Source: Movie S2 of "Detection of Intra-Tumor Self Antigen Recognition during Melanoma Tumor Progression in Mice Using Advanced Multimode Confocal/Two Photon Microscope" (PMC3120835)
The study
The authors built a fast combined reflectance confocal/two-photon microscope and used it to film B16 melanoma tumours under the skin of living, anaesthetised C57BL/6 mice, asking how transferred CD8+ T cells behave inside a growing tumour. Tumours were exposed by a skin flap with their blood supply kept, held at 37°C, and usually imaged about 10-11 days after tumour injection.

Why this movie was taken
It belongs to the checks on whether an imaged region was viable before T cells were tracked. The B16 tumour cells express YFP (green); cells without a label give no YFP signal and so appear as dark voids. The caption does not explain the yellow-orange tint or say whether this mouse received T cells. One panel: a bird's-eye 3D view of a single region (regions in this study are about 270 × 270 µm, roughly 100 µm deep). Frames are 132 s apart; the printed clock runs from 0 to 59 min 24 s. The coloured arrows are orientation axes; the printed scale appears to read 1 unit = 27.2 µm.

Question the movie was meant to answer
What, if anything, happens to the dark, unlabelled areas within the YFP-labelled tumour during imaging?

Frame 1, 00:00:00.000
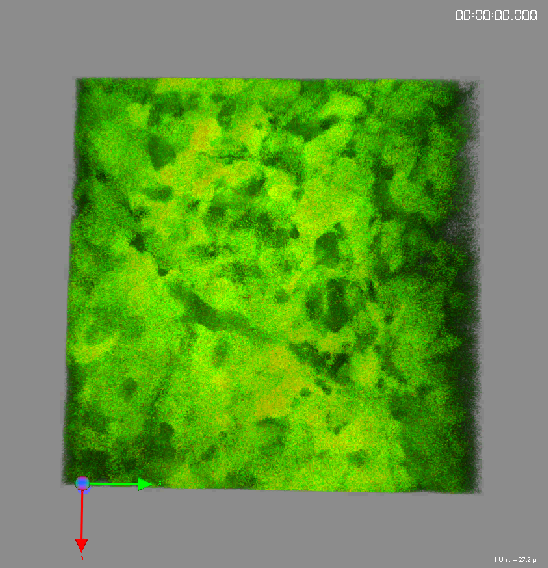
This is a living B16 melanoma under the skin, where tumour cells share space with host tissue: blood vessels, fibroblasts, matrix, macrophages and other leukocytes. The melanoma cells make YFP, so signal marks tumour cells that still hold the protein. Anything unlabelled shows only as an absence, and a void alone cannot tell a host cell from a vessel, matrix, fluid, or a tumour cell that has lost or never made YFP. The skin flap keeps its blood supply because these cells depend on perfusion for oxygen and on warmth for movement.

At the start, the melanoma cells form a dense, nearly continuous mass, with tightly packed neighbours whose borders are mostly hard to resolve. Unlabelled spaces interrupt it. Some are roughly 6–12 µm across, the size of single leukocytes; others reach about 30 µm and could hold several cells. One narrow gap runs for some 70 µm between tumour cells, probably a vessel or stromal cleft. YFP is weaker along one flank, which may reflect fewer tumour cells or poorer signal collection.

One time point cannot show viability. The test is whether these spaces stay fixed, as matrix or a stable vessel should, or shift, close and reopen as motile cells would make them do.

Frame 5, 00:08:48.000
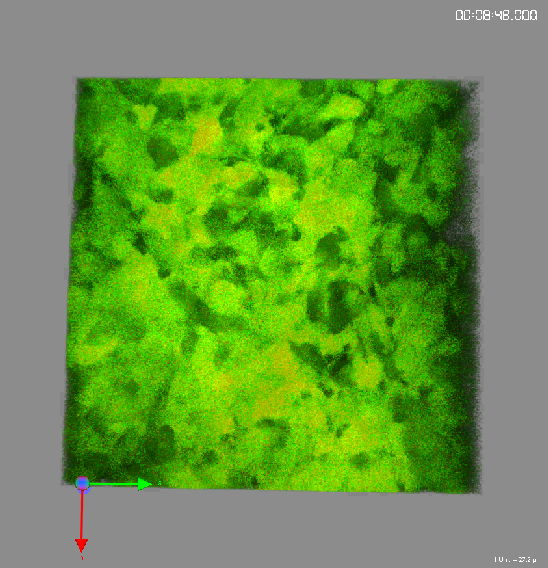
The unlabelled spaces mostly hold their places inside a steady tumour framework, while many of the smaller ones sharpen or soften together. That fits a slight shift of the tissue in depth better than many host cells moving separately. The melanoma cells around the large paired void keep their positions, and so does the thin YFP-positive strip dividing it, which suggests a lasting structure or slow host cells.

Beside the long cleft, a space roughly 10 × 15 µm is clear by about 4 min, while the cleft's far end fills with YFP signal. It lies where a fainter gap, already present at the start, leaves the cleft toward the flank, so it is probably part of a side branch and not an arriving cell. It darkens in step with changes in the distant tumour mass and has partly faded again by 8.8 min. The void above the paired one starts as a main body with a small separate lobe; the two join as its lower part brightens.

Unlabelled macrophages or other leukocytes may still be moving: one space about 6 µm wide in the tumour mass closes between 2 and 4 min. A single small void is weak evidence, because tumour cells changing shape would look the same. YFP is not lost overall, so nothing suggests widespread tumour-cell lysis.

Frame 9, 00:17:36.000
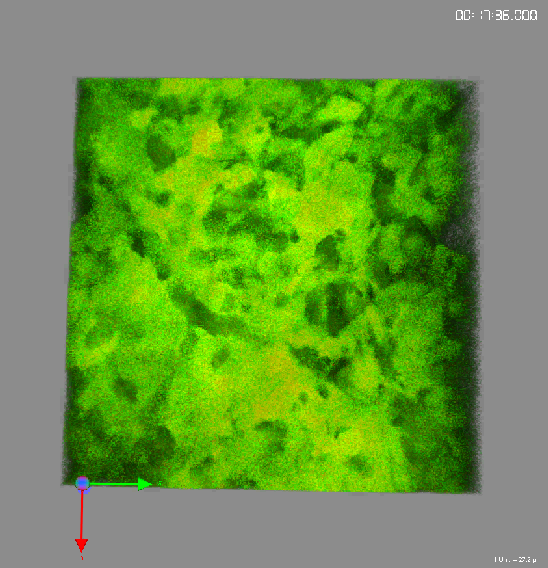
The tumour is returning toward the arrangement it had at the start, so most of the opening and closing of spaces so far was reversible. The melanoma framework stays in register, and by 17.6 min the voids resemble those at time zero more closely than those at 4–13 min. In the tumour mass beyond the long cleft, two dips in YFP that were visible at the start and then faint sharpen into voids about 10–15 µm across, mostly after 13 min. The space beside the cleft fades again, and the cleft once more runs about 70–75 µm. A reversal shared by so many spaces is expected if the tissue rises and sinks slightly; host cells moving independently would be unlikely to restore the old pattern.

A few small differences survive the return. The space about 6 µm wide that closed early has not reopened, and a void in the flank comes back larger and not quite in place. Unlabelled leukocytes or tumour cells changing shape could do this, and I cannot choose between them. The paired void also stays put, though its dividing strip blurs. YFP persists in most neighbours, giving no sign of widespread tumour-cell rupture.

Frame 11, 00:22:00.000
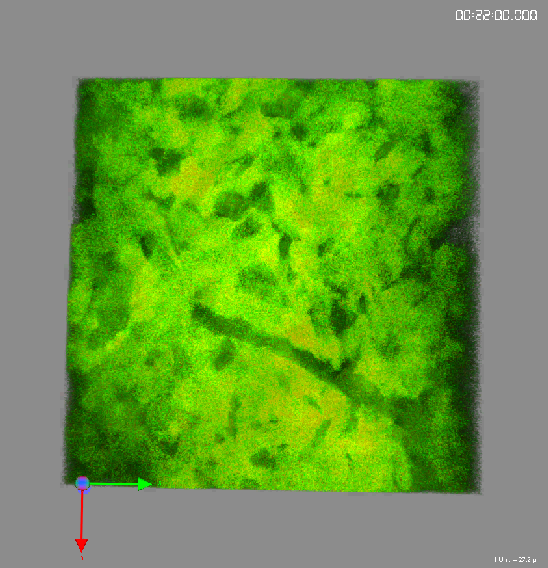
The unlabelled cleft now looks like a channel, probably a blood vessel or a sheathed stromal tract. By about 20 min its far end joins the separate voids below the paired one, and by 22 min a smooth-sided gap roughly 10–12 µm wide runs some 150 µm between melanoma cells. Its near end recedes slightly as the far end appears, as expected if the observed depth passes along an obliquely lying tube. A vessel is unlikely to grow that fast, and without a blood or endothelial label, flow cannot be judged.

Many spaces change together: the paired void loses most of its area, the flank void fills, the fainter side gap leaving the cleft is lost, and slits appear in the tumour mass beyond the channel. An oval void beside the channel, faintly present since the start, stays put and sharpens, and the shared sideways drift is only 2–3 µm, so the tissue has probably shifted in depth. Individual cells could still be migrating, but this interval cannot separate the two. YFP remains widespread, so gross tumour-cell lysis is not evident.

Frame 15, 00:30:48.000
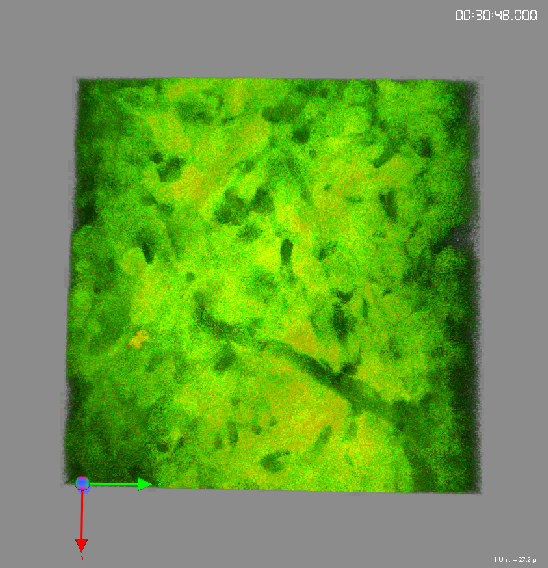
Part of the channel disappears and returns too fast for remodelling, which supports my view that the tissue shifts in depth around a lasting structure. Tumour-cell YFP covers its near and middle parts by about 26 min while the far part stays open; the gap then reopens along nearly the same path by 31 min. Several voids soften and sharpen with it. The slot-like void nearer the centre and the void beside the channel hold their places, while a new void about 5 µm wide opens at 24 min and persists, possibly a host-cell process.

The best sign of a living motile cell is now a compact body, roughly 13 µm across, that is absent at 24 min and appears in the tumour flank at about 26 min. Its emission differs clearly from that of the YFP tumour cells around it, so it probably carries another label. In companion movies of this study the second label marks transferred GFP T cells, so it is probably one of these, although the caption does not say so. It moves some 23 µm within one interval and then about 6 µm, changing outline while its neighbours stay put. That first step, about 10 µm/min, is faster than the 1–4 µm/min averages for transferred T cells in another skin-flap melanoma (PMC7387409), so a brief sprint and two different cells are both possible. YFP remains widespread.

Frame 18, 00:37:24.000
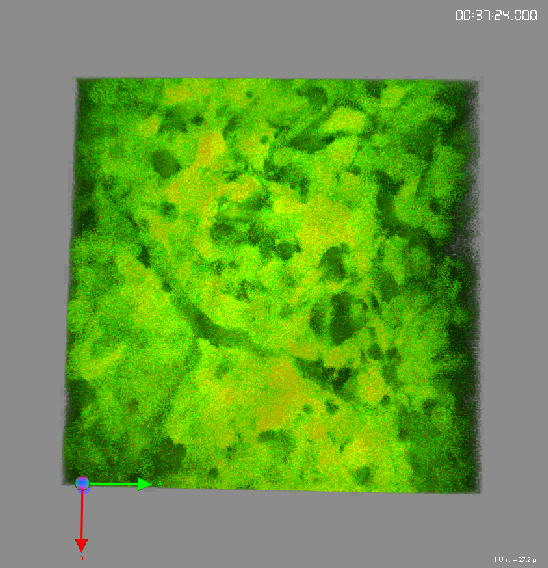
The tumour holds still for two minutes and then shifts back in depth, so spaces seen earlier return to view. Between 31 and 33 min nearly every void is unchanged. By 35 min the arrangement closely matches that at 20 min, and by 37 min that at about 18 min. The paired void regains its full width of some 35 µm with the same YFP-positive strip, and the void above it, roughly 17 × 23 µm, reopens in its old place. Host cells gathering afresh would hardly rebuild the same pattern, so these spaces are lasting features of the tissue.

The channel's far end is covered again by YFP-bearing tumour cells, while its other end extends toward the flank and the faint side cleft reappears beside it. A branching tube about 10–12 µm wide, lying obliquely, would look like this, which strengthens the vessel or stromal-tract reading. The slot-like void keeps its place while rounding up.

The body with the second label moves about 10 µm and dims by 33 min, while its surroundings are steady. By 35 min it is gone. It may have migrated away or simply left the observed depth when the tissue shifted. YFP remains widespread.

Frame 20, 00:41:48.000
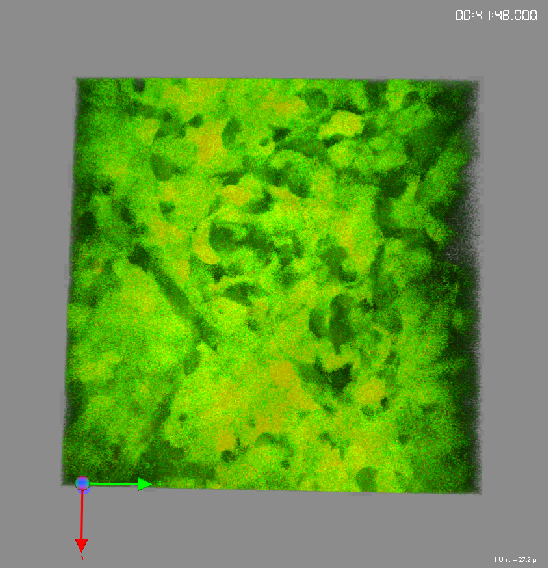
The tumour again holds nearly still for one interval and then changes almost everywhere at once, which fits a shift in tissue depth better than many host cells moving independently. Through 39.6 min the larger voids barely alter. By 41.8 min tumour-cell YFP covers the channel's curved far part, leaving a straight gap about 80 µm long and 10 µm wide. The side cleft becomes distinct over some 50–60 µm and comes close to the channel, supporting a branching vessel or stromal tract, although I cannot see the two open into each other.

Elsewhere, spaces sharpen where YFP was already patchy: one near the centre, about 20 µm wide, and another beside a bright tumour cell. Because they emerge in place, I cannot treat them as arriving leukocytes. In the patchy central space YFP now forms a rounded body with a dark surround, over the site of an earlier void. It could be a rounded tumour cell or a macrophage holding YFP debris. The divided space keeps its YFP-positive strip but loses a side lobe, perhaps as a tumour cell overlies it.

At 39.6 min a speck only about 4 µm across, with the same distinct emission as the earlier labelled body, shows in the flank and is gone by 41.8 min. It may be the edge of another labelled cell. Widespread YFP gives no sign of gross tumour-cell lysis.

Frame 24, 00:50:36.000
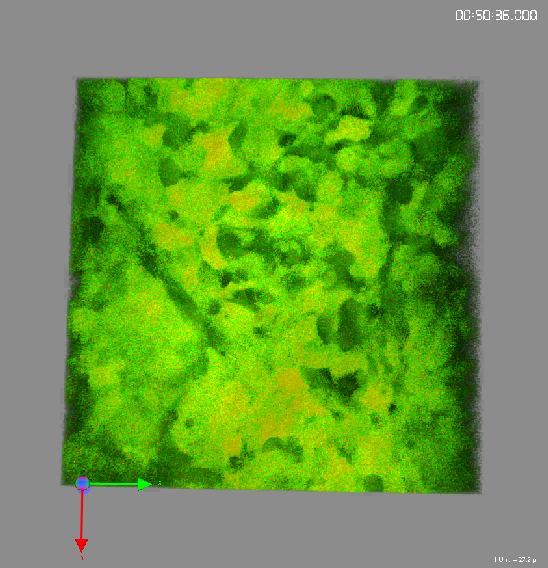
Some unlabelled spaces now change shape on their own while the melanoma cells around them hold still, the best sign so far of living host cells. The cell-sized space at the channel's near end, some 15–20 µm across, broadens toward the flank at 44 min and tapers to a pointed extension there at 46 min. At 48 min it puts out an arm about 12 µm long on the opposite side, which is largely gone by 50.6 min. A macrophage or other unlabelled cell probing between tumour cells would do this; tumour cells shifting at its border remain possible. Beside the channel, a smaller void about 8 µm wide appears at 44 min, nearly fades at 46 and is clear again by 50.6 min, among steady neighbours. It could be a second host cell moving in and out of view.

The channel meanwhile runs some 120–125 µm, up from about 80, because it takes in voids that already lay in line with its near end. A lasting vessel or stromal tract coming slightly further into view explains this better than new growth. Tumour cells and voids also move together by about 6 µm, mostly after 46 min, which is drift and not migration. The divided space keeps its shape, and the rounded YFP body in the central space stays throughout. YFP elsewhere persists, without widespread tumour-cell loss.

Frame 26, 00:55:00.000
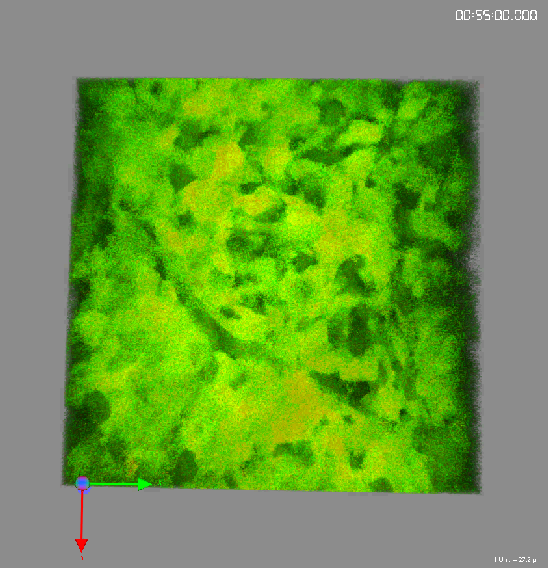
The tumour slides as a piece and also shifts slightly in depth, so most of this change is tissue motion. Melanoma cells and the spaces between them drift together by about 7–8 µm over both intervals, by nearly the same amount near the channel and around the far divided space, so there is little sign of stretching or rotation. Tumour-cell YFP encroaches on the channel's near end while its far end widens, bends and faintly extends toward the elongated void below the divided space. That is the course it took at 22 min, which strengthens the case for one lasting vessel or stromal tract. The side cleft fades as voids about 15–20 µm across sharpen in the flank.

One small unlabelled space moves on its own beneath this drift. The void about 8 µm wide beside the channel lies some 9 µm from its former place at 53 min, then shifts about 12 µm back and is elongated by 55 min, while the voids around it keep their spacing. A crawling unlabelled cell, probably a leukocyte, would look like this, if it is the same void each time.

The rounded YFP body is gone by 53 min, leaving an unlabelled space roughly 12–15 µm wide that persists. The same site was unlabelled at 37–40 min, so the body probably left the observed depth, and its loss does not establish death. The divided space keeps its strip, and widespread YFP still argues against gross tumour-cell lysis.

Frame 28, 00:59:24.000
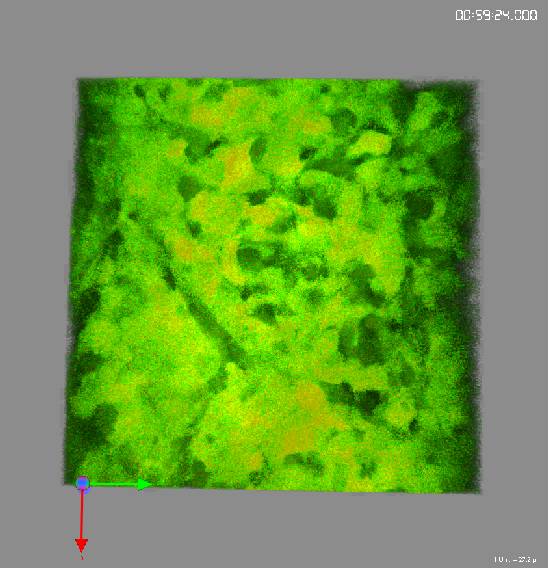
The whole tumour is still sliding, and beneath that drift it partly regains the arrangement of 42–51 min, while one small unlabelled space is lost. Melanoma cells and voids shift together by about 10 µm, in two roughly equal steps. The channel loses its far bend, mostly after 57 min, leaving a straight gap, as expected if a lasting vessel or stromal tract tilts out of the observed depth.

The small void beside the channel holds its place relative to its neighbours until 57 min and is filled by YFP at 59 min. A void close by widens again to roughly 15 µm, close to its size at 42–51 min, so that change is probably a return and not a new opening. The small void came and went even while the tissue was steady at 42–51 min, so its loss may be an unlabelled leukocyte moving on, though uneven tilting remains possible. In the central group, one space becomes a cleaner, rounded void about 15 µm across as its neighbour partly fills with patchy YFP, again much as before.

Over the hour, the larger spaces mostly persist while a few smaller ones turn over, and YFP stays widespread. That fits viable tissue with no gross tumour-cell lysis, but does not prove viability.

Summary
This B16 tumour is a packed mass of YFP-expressing melanoma cells surrounding an unlabelled compartment, which could include host cells, vessels, matrix and fluid. Most changes in that compartment are shared and reversible. From 0 to about 18 min many small spaces sharpen and soften together and then nearly regain their starting pattern. Around 20–22 min the pattern changes almost everywhere and a channel 10–12 µm wide emerges along voids already lined up at the start; its near half is covered at 26 min and open again by 31 min. The view at 35 min then closely matches that at 20 min, and the view at 37 min that at about 18 min. The tissue therefore probably moved in depth and came back, around structures that stayed put. The large space divided by a YFP-positive strip is recognisable at 0, 17.6, 37.4, 50.6 and 59.4 min. Another abrupt change at 42 min was followed by nine nearly steady minutes. Sideways drift totalled roughly 33 µm, nearly 20 µm of it after 46 min. YFP stayed widespread throughout.

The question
The movie answers partly. The unlabelled areas are not static, but the larger ones persist, and much of the apparent opening, closing and merging is tissue motion. The best evidence for local movement is from 42 to 51 min, when tumour cells and large voids hold still: a cell-sized space at the channel's near end extends and withdraws short arms, and an 8 µm void beside the channel comes and goes. That void then appears to shift about 9 µm and 12 µm against steady neighbours before it is lost at 59 min. This fits unlabelled host cells, probably macrophages or other leukocytes, moving within living tissue. Only a few spaces behave this way, tumour cells changing shape remain possible, and identity between time points is assumed. Motility and viability are supported but not proven.

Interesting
1. The channel keeps its course, and a side cleft lies near it from the start, is lost during the depth change at 20–35 min, and returns in the same place. It may be a branching vessel or an invasion-guiding stromal tract. I am fairly confident it is a lasting structure, but unsure which. Intravenous dextran, an endothelial label and second-harmonic imaging of collagen would distinguish them.

2. A compact body about 13 µm across, with emission unlike the tumour cells' YFP, appears at 26 min, moves some 23 µm, then 6 µm and 10 µm, and is gone by 35 min as the tissue shifts. Companion movies show transferred GFP T cells in the second channel, so it is probably a labelled T cell. My confidence is moderate, because two cells or a depth change could mimic the first long step, which is faster than the averages for T cells in another skin-flap melanoma (PMC7387409). Faster imaging with spectrally separate tumour and T-cell labels would test this.

3. A rounded YFP body with a dark surround sits in the central space from 41.8 to 50.6 min, and by 53 min the site is an unlabelled void, as it was at 37–40 min. A depth shift is the simplest reading; a dying tumour cell, or a macrophage carrying tumour debris, is possible with low confidence. A macrophage reporter plus a caspase or annexin V probe, viewed as depth sections, would help.

